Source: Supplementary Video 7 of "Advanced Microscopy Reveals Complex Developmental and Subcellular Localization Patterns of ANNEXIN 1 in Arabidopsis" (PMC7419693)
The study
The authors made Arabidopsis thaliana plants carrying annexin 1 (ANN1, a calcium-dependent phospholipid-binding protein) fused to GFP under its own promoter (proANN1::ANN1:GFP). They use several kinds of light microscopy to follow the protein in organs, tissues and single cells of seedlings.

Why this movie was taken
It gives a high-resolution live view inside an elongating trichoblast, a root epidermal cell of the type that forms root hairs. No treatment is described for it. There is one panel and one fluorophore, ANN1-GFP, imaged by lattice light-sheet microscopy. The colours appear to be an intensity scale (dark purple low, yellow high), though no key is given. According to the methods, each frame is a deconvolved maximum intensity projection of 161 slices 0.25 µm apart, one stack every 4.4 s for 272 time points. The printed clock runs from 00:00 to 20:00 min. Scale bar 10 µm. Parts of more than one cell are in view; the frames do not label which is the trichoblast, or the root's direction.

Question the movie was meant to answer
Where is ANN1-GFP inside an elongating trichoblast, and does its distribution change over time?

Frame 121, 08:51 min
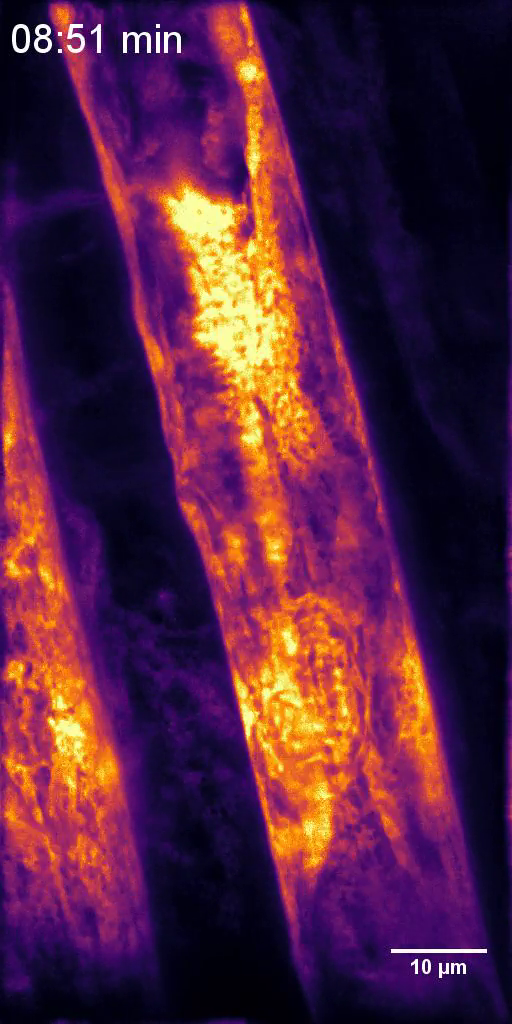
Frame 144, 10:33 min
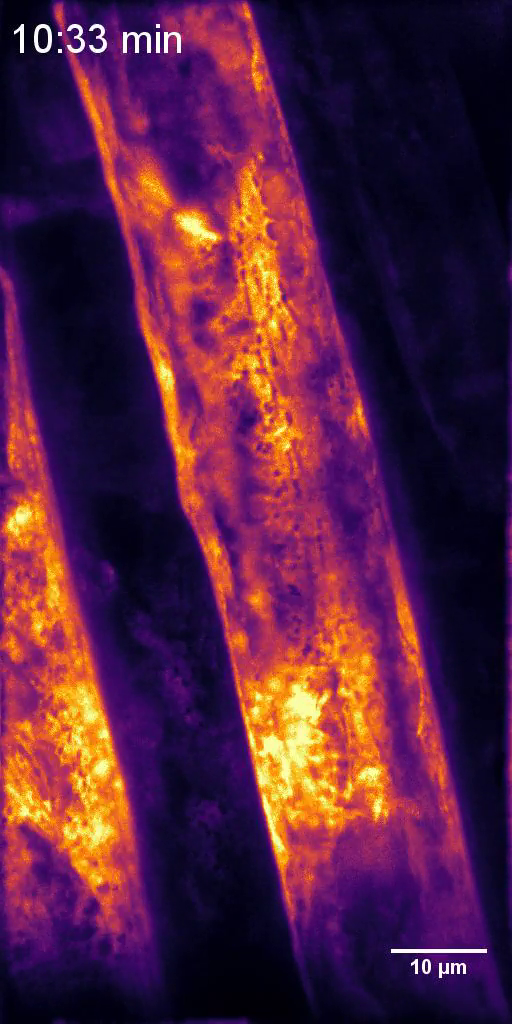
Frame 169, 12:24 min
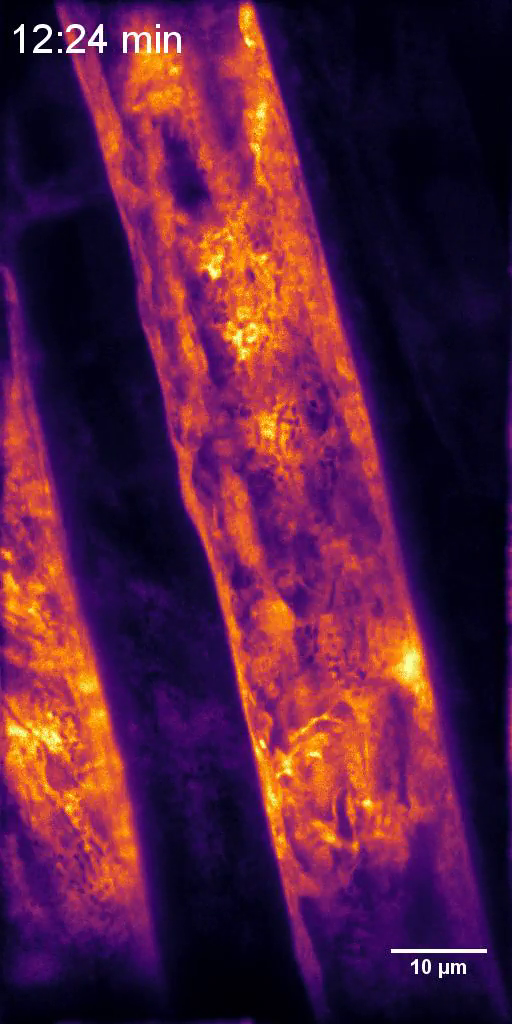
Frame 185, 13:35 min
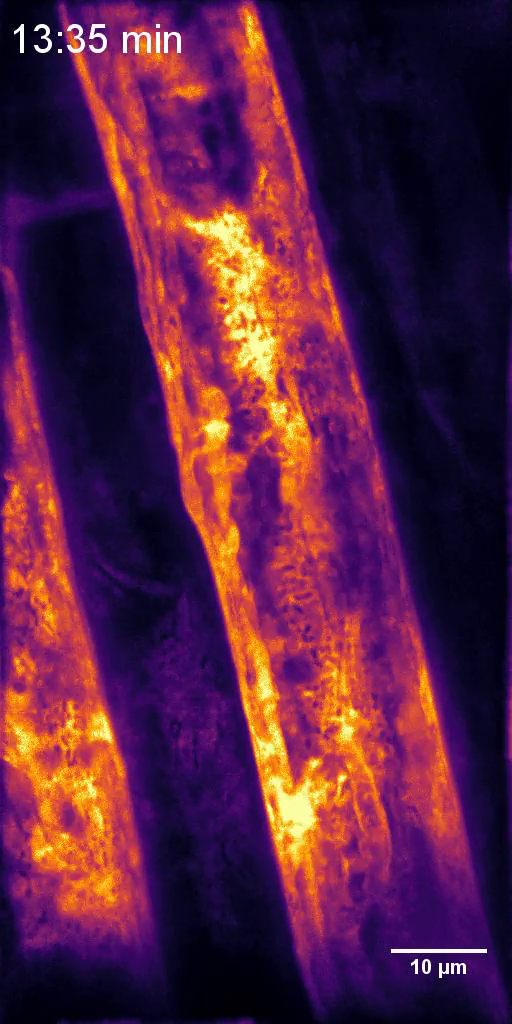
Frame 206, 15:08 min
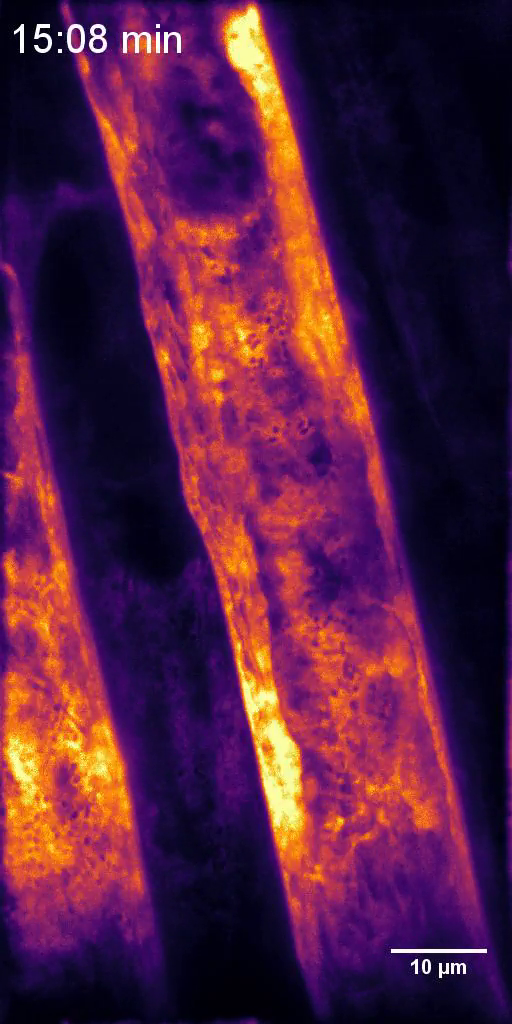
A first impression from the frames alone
ANN1-outlined loops stay sharp after the surrounding cytoplasm drains, making them a candidate site of membrane-associated ANN1. Seen: at 10:33, 12:24, 13:08 and 16:32 thin curved strands stand out against weaker surroundings, and hairpin-like loops are still visible at 17:43 after the dense pool around them has gone. Elsewhere ANN1-rich cytoplasm mostly looks like a volume studded with dark organelles. Established: annexins can bind acidic phospholipids when calcium is present. Inference: the loops could be thin cytoplasmic sheets seen edge-on between vacuolar folds, or membranes carrying bound ANN1. The projection alone cannot decide.

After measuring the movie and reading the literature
Loops look like thin cytoplasm, origin untested
Thin glowing loops in one elongating root cell are real and are about as bright as ordinary cell fluid, so thin films of cytoplasm between vacuoles would be enough to explain them, but the comparison that would separate this from membrane-bound annexin was not made.

The test that would decide this is missing. Only free GFP in the same kind of cell, imaged the same way beside a tonoplast or ER marker, could show whether these loops carry membrane-bound ANN1. What follows rests on two traced loops in one cell.

Root cells of this age are mostly vacuole, and their cytoplasm includes sheets and strands between vacuolar folds. A soluble protein will draw those too.

The loops are real. Loop A was followed for 16 frames and hairpin B for 27, about two minutes, at widths of 0.5-1.0 µm. Only 1.8 % of random traces in the same dark zone match their contrast.

Their described history is partly right. B stayed steady; A lost 39 % of its peak while the neighbouring pool lost 8 %. The pool left of B had not gone at 17:43: it read 151, against 149 when tracking began. A bright mass over B's site did clear, and faint lines had been there before it came. A maximum projection shows the brightest slice, and projecting eight earlier frames over B weakened it in all eight. Some of the apparent persistence is therefore uncovering.

Brightness does not identify a membrane. Both loops were below the adjacent pool in all 43 frames, but that reference is the brightest one. Against the mid-cell median, A was dimmer in 1 of 16 frames and B in 10 of 27. They are about as bright as ordinary cytoplasm. On one detector their contrast falls within the spread of other lines on dark backgrounds in the same cell, and Video 8 has similar lines.

Three results go against my reading. B's height did not follow the pool; the loops exceed mid-cell cytoplasm in most frames; and line signal in the lower cell did not scale with its mean as it did elsewhere, even without clipped pixels. The authors also mark the nucleus within this meshwork earlier and favour ER association.

In favour, a single optical section shows ANN1-GFP filling thin cytoplasm between vacuoles (Fig 8A), and free GFP outlines similar strands (Fig S6A). The nearest paper found that soluble GFP labels Arabidopsis transvacuolar strand tips and gave the same caution. Only the particular protein and cell are left as new.

Thin cytoplasm remains my best guess, at about 70 %. It is inferred, and bound ANN1 remains open at about 15 %.

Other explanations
1. ANN1 bound to tonoplast or folded membrane (about 15 %). For: annexins bind phospholipids with calcium; B persists at steady height independent of the pool; the loops exceed mid-cell cytoplasm in most frames; the paper cites tonoplast among ANN1 locations. Against: no excess over the adjacent pool in 43 frames; A fades; no control-condition overlap with FM4-64 at the plasma membrane, which does not test the tonoplast. A sub-resolution membrane could carry bound protein yet look dim, so it is not excluded.
2. Perinuclear ER or nuclear-envelope folds (about 13 %). For: the authors place the nucleus in this meshwork at 01:10-01:46 and suggest ER/nuclear-envelope association. Against: no nuclear or ER marker; B lies in the dark basal zone outside the dense meshwork.
3. Deconvolution or noise artefact (about 2 %). Against: same curves followed over 16 and 27 frames, contrast above random seams. Deconvolution may exaggerate sharpness.

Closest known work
Nearest: PMC4411111 (opened, passages). Same: dynamic Arabidopsis transvacuolar strands; a soluble GFP labels strand tips as the studied protein does, so tip signal may simply be cytoplasmic protein, and strands may be cross-sections of sheets. Differs: protein RBB1, other tissues, no annexin. Left as new: only that ANN1-GFP marks such lines in one trichoblast.
PMC7419693 (opened, source): same cell and strands in Fig 7; loops not analysed.
PMC1190192 (opened, passages): 3-D tonoplast imaging in tobacco cells shows strands radiating from the nuclear region and large sheets crossing the vacuole, and says projections can mislead. Differs in species and membrane marker.
PMC5877115 (opened, passages): PLDα1-YFP is cytosolic and in cytoplasmic strands, and high in trichoblasts. Differs in protein; no loop dynamics in passages read.
PMC12583038 (abstract opening only): tonoplast-localised formin in root transition zone; a lead.

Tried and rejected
Withdrawn from my first draft: 'dimmer than ordinary cytoplasm'. It held only against the adjacent pool; other cytoplasm boxes gave mixed results.
First ridge tracker failed on B and drifted on A; numbers discarded. First detector run crashed, redone. Seam contrasts (about 0.64) and detector contrasts (about 0.3) use different windows and are not compared with each other.
Kymograph of B hints at downward movement of brightness in frames 228-236, but the strand moves and a crossing strand contaminates it; no flow claimed. Lag correlations inconsistent. Regional scaling held in four regions but failed in the lower cell (0.19), and removing clipped pixels did not rescue it; not used as support. The neighbour cell gave lower line contrast (0.17). Random seams may themselves hit real strands, making that null conservative.

